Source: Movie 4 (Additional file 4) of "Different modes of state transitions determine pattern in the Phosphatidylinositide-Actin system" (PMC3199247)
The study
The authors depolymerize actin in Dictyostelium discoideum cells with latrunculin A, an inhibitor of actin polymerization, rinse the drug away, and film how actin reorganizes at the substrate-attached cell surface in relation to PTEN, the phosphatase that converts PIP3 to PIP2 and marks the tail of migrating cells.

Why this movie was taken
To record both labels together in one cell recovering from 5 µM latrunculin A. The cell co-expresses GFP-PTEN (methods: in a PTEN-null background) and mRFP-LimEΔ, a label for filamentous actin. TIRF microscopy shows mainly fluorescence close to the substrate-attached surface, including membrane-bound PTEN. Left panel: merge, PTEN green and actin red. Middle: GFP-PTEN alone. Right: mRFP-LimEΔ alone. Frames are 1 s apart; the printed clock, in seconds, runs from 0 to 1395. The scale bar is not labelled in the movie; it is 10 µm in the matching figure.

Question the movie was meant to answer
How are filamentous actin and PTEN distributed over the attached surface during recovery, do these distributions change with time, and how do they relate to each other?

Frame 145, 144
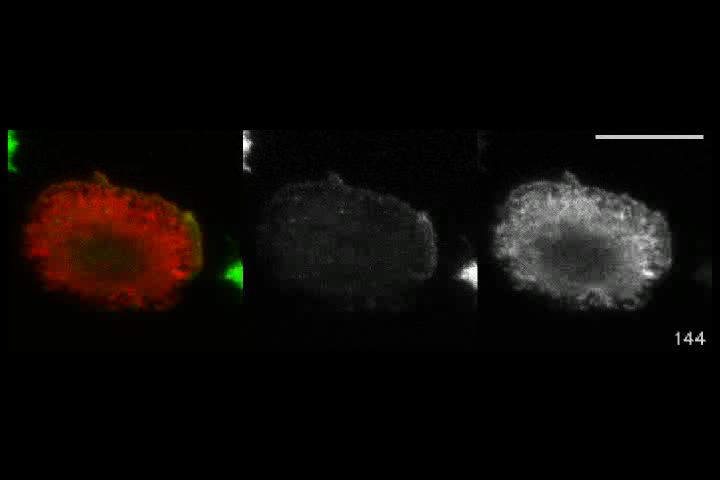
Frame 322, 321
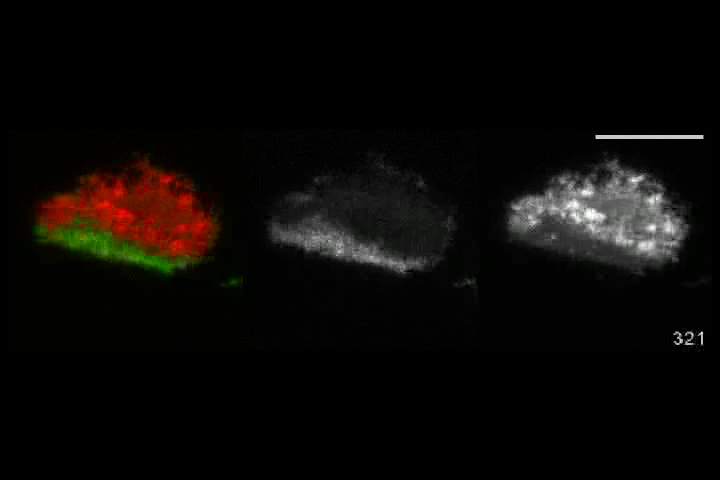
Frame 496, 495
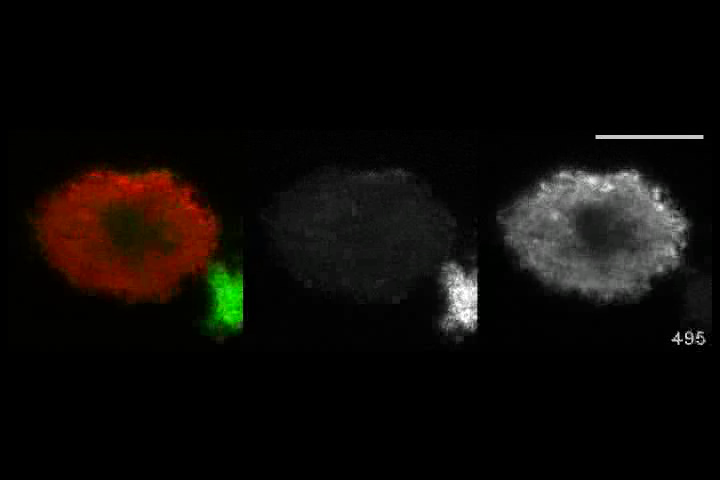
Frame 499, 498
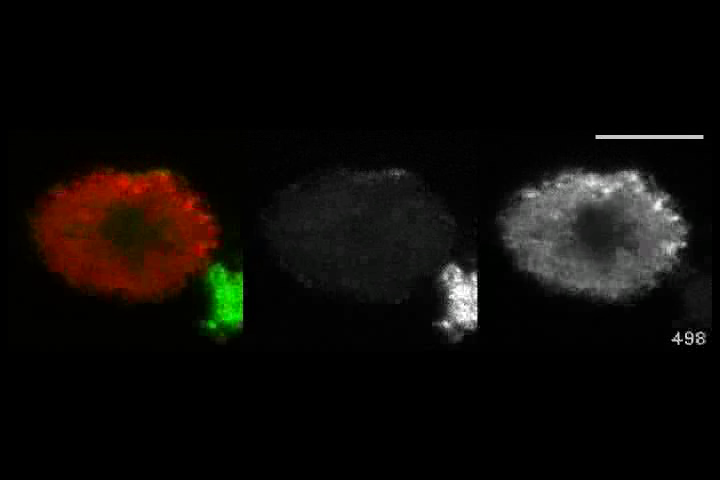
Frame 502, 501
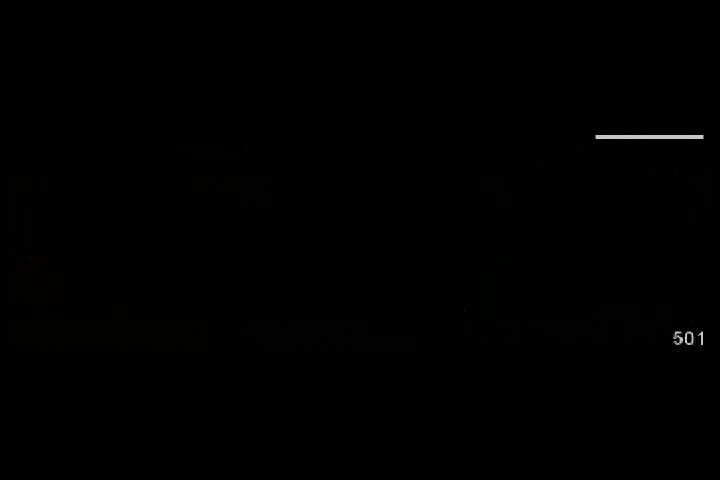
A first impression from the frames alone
Each PTEN return starts away from, and sometimes nearly opposite, the flank where PTEN was last lost. Seen: PTEN is last lost on the upper flank near 117 and returns on the lower flank at 231; lost at the left near 357, back at the top (trace 495, zone 567); lost at the lower right near 678, back at the lower left near 828; lost at the upper-left corner near 957-969, back on the upper right at 1035-1047; lost on the right near 1194-1212, back on the left by 1269. None of the five returns reuses the last-lost flank, and the tail becomes an advancing edge more than once. Inference: membrane just converted to the PIP3/actin state may be refractory, so the border that has held actin longest switches first, giving a spatial memory that moves the tail around. Five events in one cell cannot exclude chance.

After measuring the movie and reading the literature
Tail marker returns on roughly the opposite side
As this amoeba recovers from an actin-blocking drug, its tail marker PTEN repeatedly fades and comes back as a broad zone on roughly the other side of the cell, as the authors themselves report and illustrate for this same cell.

Two things come first. The observation holds for 5 of 5 returns in one cell only with a strict definition of loss, and its proposed cause, a refractory membrane, is untested: nothing was perturbed and waiting since actin arrival was not measured.

In Dictyostelium, membrane-bound PTEN marks the tail and actin the front. In this cell, recovering from latrunculin, PTEN enters from the border, retreats as the actin wave expands, and enters again. In a perimeter kymograph successive PTEN zones are 139 to 176 degrees apart, in 5 of 5 steps. From the last bright remnant to the next onset the distances are 77 to 138 degrees, nearer a quarter turn than opposite. With other rim widths and thresholds of 3 or more, all 43 usable estimates are 63 to 173 degrees. With thresholds of 2 and 2.5, several returns lie within 30 degrees of the last spot.

Several details were wrong. PTEN does not vanish from the upper flank at 117; a faint rim stays on the right until about 200 s. A right rim coexists with the new lower-left zone at 823. The fourth and fifth returns lie beside a persisting rim. Blank frames hide part of two returns, which both begin earlier.

In the one other movie opened, a round cell in latrunculin, a circulating crescent turns into alternation, and 14 of 14 returns from 850 s are 124 to 175 degrees from the last-lost side.

Onset sites had been free of PTEN for longer than the median border in 5 of 5 and 13 of 13 events, which suits refractoriness but equally any antiphase oscillator. Against the strict form, sites that had waited longer were passed over. An alternative, one crescent precessing clockwise, has some support in this cell (drift within 5 of 6 zones), but its sign is not stable for the first return and the other cell drifts both ways.

The source paper reports the result for this very cell: Figure 4's legend says each entry starts 'roughly opposite to the previous one'; Figures 7 and 8 measure alternation in the other cell and Figure 10D draws it. The authors cite oscillator models with a slow inhibitor or deactivation. Refractory periods in related PIP3 waves are discussed in later papers. What is left is a loss-to-return angle from five events in one cell. The finding is sound in outline, already reported, and of low interest.

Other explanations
1. Local refractoriness as a contributing element (about 0.4), or strictly 'the border longest in actin switches first' (about 0.1). For: waiting time since PTEN at the onset site is above the median in 5 of 5 main returns (percentiles 0.67-0.82) and 13 of 13 in movie 10 (0.57-0.96; these 13 start at 1056 s). Against: longer-waiting sites were passed over, 708 s at 155 deg for 465 s at 235 deg, and 582-609 s at 95-125 deg for 300 s at 190 deg; any antiphase oscillator also gives above-median waiting. Waiting time was measured from PTEN loss, not from actin arrival.
2. Re-expansion beside a persisting PTEN rim (about 0.3, for returns 4 and 5 only). For; low-threshold angles in checks. Against: returns 1 and 3, where a right rim remains while the new zone appears elsewhere; the movie 10 angles.
3. Chance (about 0.05). The five-event distance test alone gives 0.06; zone opposition gives 0.0004, and movie 10 repeats it. Successive events in one cell are not independent.
4. Artefact of blanks, neighbour or cell movement (about 0.05). Against: three returns lie outside the gaps, two begin before them, the neighbour was masked.

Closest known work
PMC3199247 (source, opened): nearest, same cell and same rule (entry roughly opposite the previous entry). Left over as new: only the loss-to-return measurement and its dependence on threshold.
PMC6432713 (opened at passages): Ras/PIP3 travelling waves in latrunculin- and caffeine-treated Dictyostelium, with excitability and a refractory period; no return-angle rule in the passages read.
PMC8479871 (opened at passages): excitable PIP3 waves with refractory period, rotation, reversal and pinning; actin blocked, PIP3 in 3D.
PMC2581918 (opened at passages): PI3K/PTEN-dependent rotation and oscillation of cell shape; migrating cells.
PMC2851664 (opened, no matching passage).
PMC6203803 (abstract only): mutual inhibition of PTEN and PIP3.
Arai et al. 2010 and Gerisch et al. 2012 were searched for, not found, and not read.

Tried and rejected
- Strict 'longest without PTEN switches first': longer-waiting sites passed over.
- A faint trail bridging every cycle: 1 of 5 only, thresholds up to 2.2.
- Loss and return exactly opposite in the main cell: p = 0.22.
- 'Always clockwise' returns: does not survive changes of threshold and rim width.
- Movie 10: first mask failed, replaced by a fixed circle; event at 2000 s dropped as a splice.
Not run: the test against actin arrival time, and many cells; the movies opened give two.

